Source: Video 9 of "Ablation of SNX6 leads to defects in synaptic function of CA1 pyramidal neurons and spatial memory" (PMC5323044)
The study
The authors delete SNX6, a sorting nexin known as an adaptor between the dynein-dynactin motor and endosomal cargo, from the mouse central nervous system, and examine what it does in hippocampal neurons, including the trafficking of the postsynaptic scaffold protein Homer1b/c in dendrites.

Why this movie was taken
It is the Snx6 knockout half of a pair; the companion movie shows a wild-type neuron. A dendrite of a cultured Snx6-/- mouse hippocampal neuron co-expresses mEmerald-Homer1c (green) and Rab7-RFP (red, a late endosome marker). Three stacked panels show the same field: merge on top, mEmerald-Homer1c in the middle, Rab7-RFP at the bottom. Live imaging by total internal reflection fluorescence microscopy (TIR-FM) at 37°C, acquired at 2 frames/s; the printed clock runs from 0 to 107 s. Scale bar 1 µm.

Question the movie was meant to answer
In a dendrite lacking SNX6, how do Rab7-labelled and Homer1c-labelled structures behave over time, and what is the relation, if any, between the two signals?

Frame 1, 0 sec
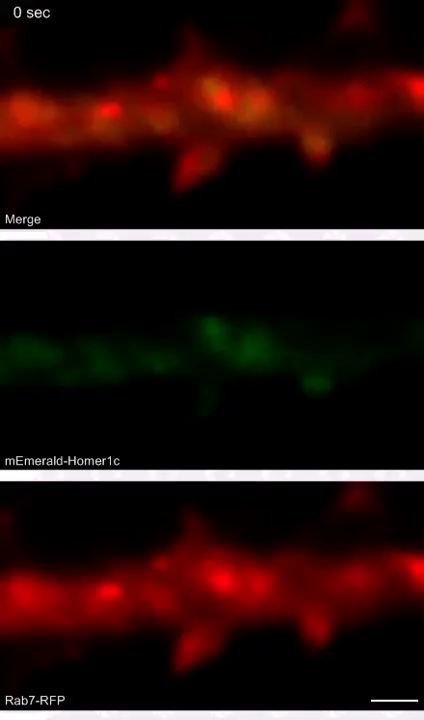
This dendrite carries two systems that may meet: late endosomes, marked by Rab7, and the postsynaptic scaffold, marked by Homer1c. Rab7 cycles between a membrane-bound GTP form and a soluble GDP form, so its signal combines endosomes with a cytosolic pool. Homer1c forms coiled-coil tetramers that, in other work, link Shank to group I mGluRs and IP3 receptors in spines. Motors move endosomes along dendritic microtubules, whose mixed polarity lets dynein carry cargo either way; SNX6 is known to link dynein-dynactin to some of that cargo. With SNX6 absent, the movie asks whether Rab7 and Homer1c structures still move, and whether they move together.

At the start, Rab7-RFP fills the shaft and its protrusions, probably as the soluble pool, with a few brighter spots that are likely late endosomes. Homer1c is weaker: hazy along the shaft, concentrated in two neighbouring shaft patches and in one short protrusion, probably a spine head. The larger protrusion on the same side holds Rab7 but little Homer1c. One bright Rab7 spot abuts a Homer1c patch without matching its outline, while another has no comparable Homer1c peak. At this resolution, with Rab7 everywhere, overlap cannot establish association; shared movement would be stronger evidence.

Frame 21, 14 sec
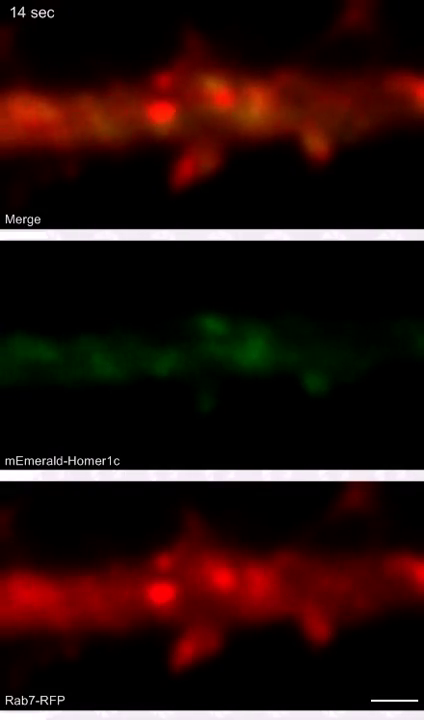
A Rab7-labelled late endosome switches from pausing to directed travel, so losing SNX6 does not stop all late-endosome movement. The compact endosome upstream of the protrusions stays within 0.1 µm until 10 s. It then elongates along the dendrite and advances about 1.2 µm toward the central Homer1c patches by 14 s, most of it between 11 and 13 s at about 0.45 µm/s. A sustained run after a pause suggests motor engagement on a microtubule. Mixed polarity leaves the motor unknown: kinesin, or dynein recruited by another adaptor such as RILP, which links dynein to Rab7 endosomes in dendrites (PMC10035078). Its rounder, brighter signal on arrival may simply mean it moved nearer the coverslip in the TIRF field.

Two smaller endosomes move first. A faint one in the shaft beyond the short protrusion shuttles back and forth over about 1 µm and reaches the far field edge at 5 s. Another, at the shaft margin near the large protrusion, swings out about 0.35 µm by 5 s and is back by 8 s.

Homer1c does not visibly travel with any of them: it remains at the departure site, and the Homer1c beside the arrival point was already there. The Rab7 spot by the central Homer1c patches stays put.

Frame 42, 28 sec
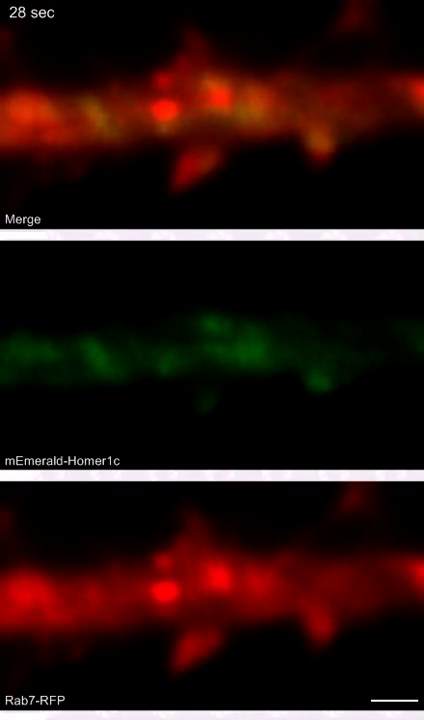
A second, fast late endosome crosses almost the whole visible dendrite while the first one stays parked, so long-range transport still works without SNX6. A dim Rab7 structure comes in from the far field edge at 18-19 s, is brightest at the shaft edge between the two lower protrusions at 21 s, passes the base of the large protrusion at 22 s and lies below the upstream shaft by 24 s. From 19 to 23 s it covers about 6 µm at 1.6 µm/s, then slows to roughly 0.2 µm/s there. Evenly spaced sightings in successive seconds point to a single organelle, and that speed needs a motor. It passes both protrusions without pausing to enter them.

The earlier traveller holds its place near the base of the large protrusion, apart from an excursion of about 0.35 µm upstream at 24-25 s that reverses by 26 s, as if on an elastic tether or pulled by opposing motors. The Rab7 spots beside it and at the central Homer1c patches stay confined.

No Homer1c signal follows the fast endosome. A small Homer1c patch lies just beside the parked endosome, but its outline does not match, so proximity does not indicate shared cargo.

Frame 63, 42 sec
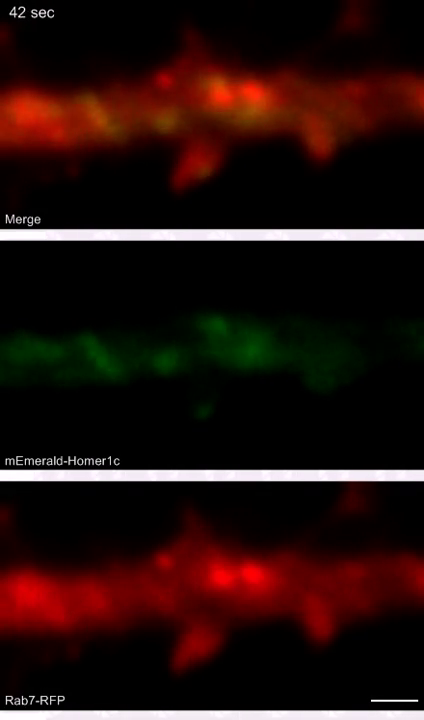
The parked late endosome starts a second run, so its stop was a pause rather than permanent anchoring. By 30 s it abuts the Rab7 spot at the central Homer1c patches, and by 33 s there are two bright spots, the farther almost 2 µm from the parking site, about 0.45 µm/s if the endosome passed its neighbour. It may instead have pushed or replaced it; touching blurs their identities. The spots collapse into one compact signal at 36-37 s and separate again by 42 s, suggesting back-and-forth movement or transient contact, not stable fusion; one dipping out of the TIRF field is also possible.

A fainter endosome enters from the opposite side. Rab7 leaves the far field edge at 34 s, moves in more than 1 µm by 37 s at about 0.4 µm/s, then hovers, so traffic runs both ways.

Homer1c follows neither. The small patch beside the parking site stays behind and becomes clearer, so the two were neighbours rather than shared cargo.

Homer1c fades in the short spine-like protrusion after 30 s while Rab7 remains, and sharpens slightly in the larger one. Scaffold exchange or a shift in depth could explain this; no carrier is seen linking the two.

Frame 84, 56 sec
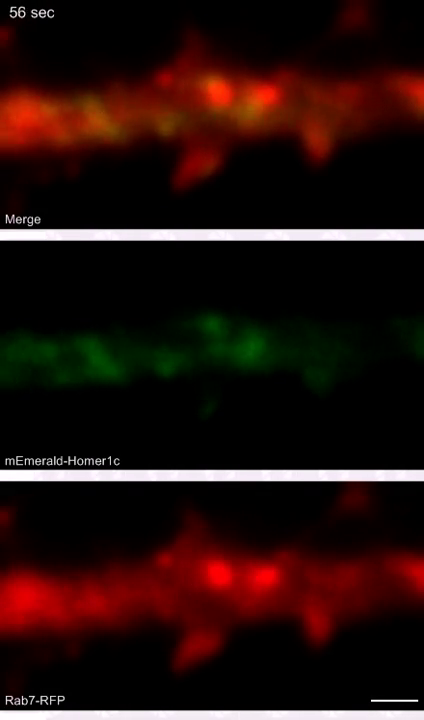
The two late endosomes at the central Homer1c patches remain separate, and only one of them is mobile, which argues further against stable fusion. The nearer one stays within about 0.05 µm, while the farther one moves about 0.2 µm away by 45 s, slips most of the way back by 49 s, then moves out again. Their spacing reaches about 1 µm at 56 s, up from roughly 0.7 µm. This small reversing motion probably reflects opposing motors or an elastic tether, and shows that limited bidirectional movement is possible without SNX6. As it moves out, the farther endosome elongates along the dendrite, as the first traveller did before its run, though elongation alone does not predict another.

Homer1c again stays behind: both central patches keep their positions, and the one below the endosomes becomes more compact while the mobile endosome shifts past it. Homer1c in the larger protrusion fades, reversing its earlier sharpening, with no carrier seen leaving. Farther along the shaft, Rab7 signal extends in from the edge of the field, possibly another endosome arriving.

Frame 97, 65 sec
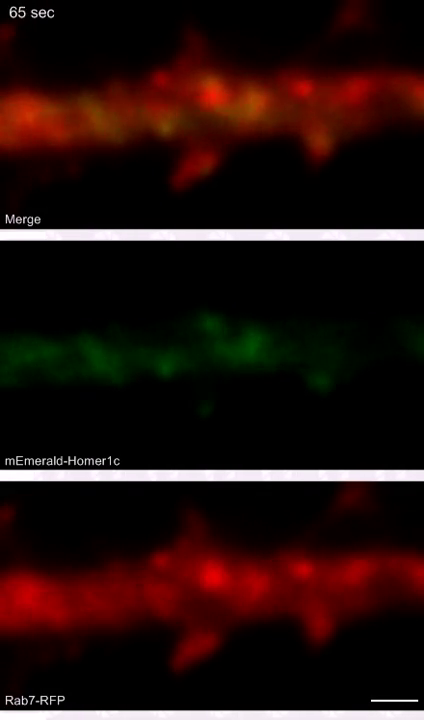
Late endosomes now travel in opposite directions along this SNX6-null dendrite. After 58 s, the farther endosome at the central Homer1c patches stretches into a streak, and by 60 s a compact Rab7 spot lies about 0.7 µm away, roughly 0.3 µm/s if it is the same organelle. It then holds near the short protrusion. Fainter Rab7 left over the Homer1c patch could be a fragment, a second endosome, or shaft signal that the bright spot had masked.

From the opposite side, Rab7 signal at the field edge moves inward by about 1.5 µm between 57 and 61 s, fastest in the first two seconds at about 0.6 µm/s, then stalls short of the oncoming endosome, supporting an arriving endosome. Mixed microtubule polarity would let either motor drive either run. The nearer endosome dims and recovers almost in place, probably by moving in depth.

Homer1c joins neither run: its central patches stay put. It partly recovers in the short spine-like protrusion with no visible carrier, so exchange or depth remains possible.

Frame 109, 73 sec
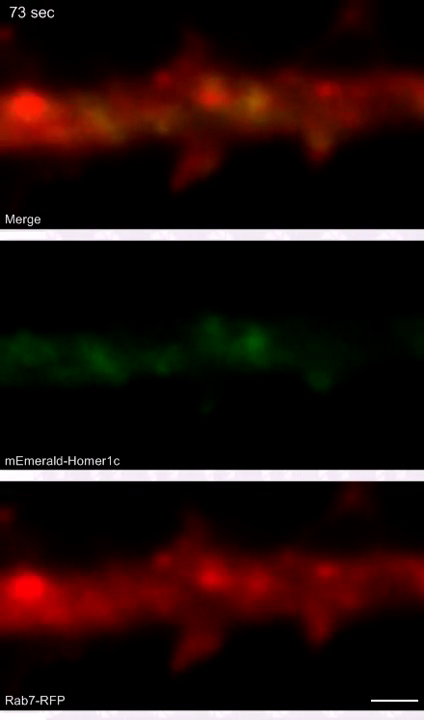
Late endosomes meet, separate, and one then runs the length of the dendrite in view at about 0.9 µm/s. The arriving endosome and the one near the short protrusion become a single brighter Rab7 spot at 66 s. By 67 s one spot stays behind and a fainter one has split off toward the central patches, so this was overlap or brief contact rather than lasting fusion. The one that leaves is probably the arrival continuing its course, though the resident reversing would look the same.

The departing endosome can be followed every second: across the central patches at 68-69 s, past the small spot near the large protrusion at 70 s, along the upstream shaft at 71-72 s, and close to the field edge at 73 s, where it shines much brighter, probably because it lies nearer the coverslip. It covers 5.6 µm in even steps, which fits one motor-driven organelle better than separate endosomes rising in turn. The parked neighbours it passes keep their places. At 71 s another small Rab7 structure enters from the far edge, moving the same way.

Homer1c shows no matching succession along this path, although the runner crosses both central patches.

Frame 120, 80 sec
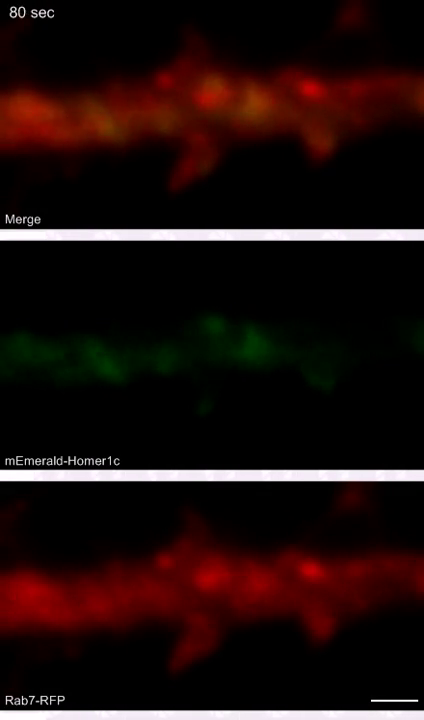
A small late endosome travels along the lower edge of the shaft from the short protrusion to the large one, visiting neither, which shows that transport continues past these probable spines. It reaches the base of the short protrusion at 74 s, is at the shaft edge between the two by 76 s, pauses for about two seconds, and lies at the base of the large protrusion at 80 s, averaging about 0.4 µm/s. The run and brief stop suggest a motor that stalls or lets go and then re-engages. The large upstream endosome is gone by 74 s; it was about 0.7 µm from the field edge and moving outward at 0.9 µm/s, so it probably left the field. The nearer central endosome stays in place.

The endosome above the short protrusion is nearly still until 78 s, then brightens, elongates and moves about 0.2 µm back toward the central Homer1c patches by 80 s, the start of a motor-driven return or another excursion on a tether.

Homer1c follows none of them. As the small endosome passes at 74 s, Homer1c in the short protrusion briefly extends toward the shaft, then draws back and dims by 79 s, with none carried along the shaft edge. Both central patches keep their compact peaks.

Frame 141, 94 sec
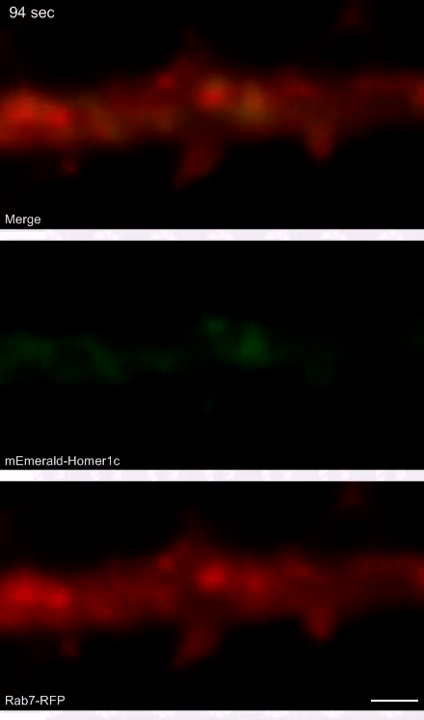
Two late endosomes now move in opposite directions in the upstream part of this SNX6-null dendrite. A large one comes in at the field edge at 84 s, is about 0.5 µm inside by 85 s, and advances almost 1 µm toward the protrusions by 92 s, about 0.14 µm/s, then stalls. It may be the organelle that left there at 73 s coming back, or a different one. Slow, directed travel fits a motor working against drag or an opposing motor; its dimming may reflect sinking from the TIRF field.

The small endosome running along the lower shaft edge keeps going past the base of the large protrusion at about 0.4 µm/s until 85 s. It then slows to about 0.1 µm/s below the upstream shaft, perhaps in a thin process, close to where the fast endosome at 23-28 s also slowed. The endosome above the short protrusion slips another 0.2 µm back by 85 s, stops well short of the central patches and is faint by 93 s. The small one near the large protrusion makes a 0.3 µm excursion at 85 s and returns.

No Homer1c peak accompanies either traveller. The central patches persist. Elsewhere Homer1c weakens as shaft Rab7 dims too, so much of this fading is probably optical (depth or bleaching) rather than scaffold loss.

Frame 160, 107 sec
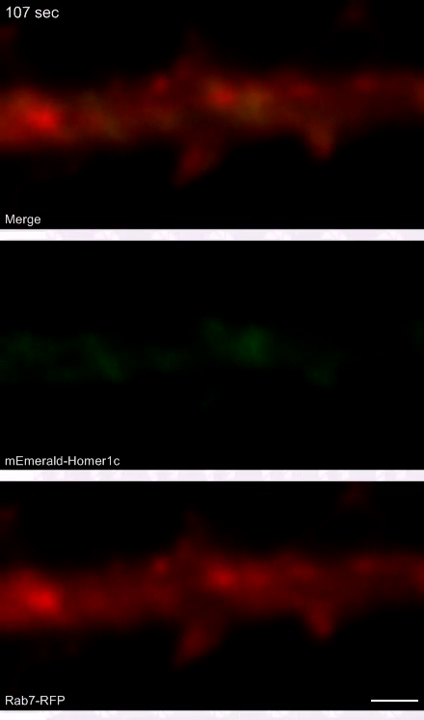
Late endosomes end the movie making short, reversible moves without SNX6. The upstream traveller creeps back slightly from 96 s, then its bright Rab7 peak shifts back about 0.3 µm between 104 and 105 s and grows stronger, suggesting reversal or overlap with a neighbouring organelle. Fainter Rab7 signal ahead of it at 97-101 s is lost by 103 s. The small endosome near the large protrusion jumps about 0.3 µm upstream at 103 s and is mostly back by 105 s, its second such excursion. The long-parked central endosome shifts about 0.5 µm farther into the Homer1c region by 104-105 s, then partly returns. In cultured neurons such very short movements of Rab7 endosomes seem independent of dynein, while long runs in both directions need it (PMC10035078), so these steps alone say little about SNX6.

Homer1c remains in its central patches as Rab7 moves past, and is now close to the detection limit in the short protrusion. Across the movie I see no convincing co-transport. The companion wild-type dendrite also shows Rab7 runs that Homer1c does not follow, so the separation of the two signals cannot be put down to SNX6 loss; it suggests that these late endosomes are not the usual carriers of Homer1c.

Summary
Late endosomes in this SNX6-null dendrite alternate between long pauses and short runs, and a few cross the whole field, as expected when motors repeatedly engage and release on microtubules. Rab7 marks these endosomes above a diffuse, probably soluble pool. One endosome leaves its pause after 10 s, advances 1.2 µm by 14 s, parks near the large protrusion until about 29 s, then moves into the central Homer1c region by 33 s. Endosomes there touch and separate (36-42 s), and one appears to continue to the shaft near the short protrusion by 60 s, while others arrive from the opposite direction (34-37 and 57-61 s). Three long runs go the other way: about 1.6 µm/s at 19-23 s, 0.9 µm/s at 67-73 s after two endosomes meet, and about 0.4 µm/s along the lower shaft edge at 74-85 s. The first and third slow at the same place below the upstream shaft. A large upstream endosome enters at 84 s, advances slowly, stalls and shifts back by 105 s.

Homer1c behaves as a locally retained scaffold: its central patches persist from 0 to 107 s. It varies in place within the protrusions. Its late fading, from about 64 s, comes with a fall in shaft Rab7, so it is probably largely optical (depth or bleaching).

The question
The movie answers this well for one dendrite. Rab7-labelled endosomes still move without SNX6, in both directions, over short and long distances, whereas Homer1c patches stay in place and only fluctuate locally. The clearest evidence is the three long runs: no Homer1c peak follows them, although a moving Homer1c signal of about a tenth of a central patch would have been detectable. Slower endosomes also leave Homer1c behind (parking site, 30-33 s), though a weak load on those is harder to exclude. The signals overlap at the central patches, but endosomes move past without carrying them. I therefore see proximity without co-transport.

This separation is not a knockout effect: in the wild-type companion, Rab7 endosomes also run, one at about 1.5 µm/s, without Homer1c following. By contrast, in the authors' movie of Homer1b with SNX6, a Homer1b structure moves in step with SNX6. Homer1b/c transport therefore probably uses SNX6-linked carriers rather than these late endosomes, which can recruit dynein through other adaptors such as RILP (PMC10035078). Whether Homer1c transport itself fails without SNX6 cannot be judged here, since neither Rab7 movie shows a clear mobile Homer1c structure; counts across cells are needed.

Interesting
1. Late endosomes pause at the central Homer1c patches and near the protrusion bases, and two runners slow at the same place below the upstream shaft. Actin, ER contacts or local microtubule organisation could hold them there. Confidence is low, because few organelles are seen. Mapping pauses against actin, ER and microtubule markers, with randomised positions and brief actin disruption, would test this.

2. Endosomes make small reversing excursions (5, 24-25, 42-56, 85 and 103-107 s) besides long runs. In other cultured neurons, blocking dynein reduces long-range Rab7 movement both ways but spares very short movements (PMC10035078), so the two may have different causes here. I am confident of the motion, not of its cause. Microtubule-polarity mapping, acute dynein or kinesin inhibition and RILP depletion in the knockout could separate them.

3. Homer1c fades and partly recovers in the short protrusion (30-65 s) with no visible carrier, while the central patches persist. Local scaffold exchange could differ between sites. Confidence is low, because depth changes also contribute. FRAP with a membrane or volume marker, in wild-type and knockout neurons, would test exchange directly.

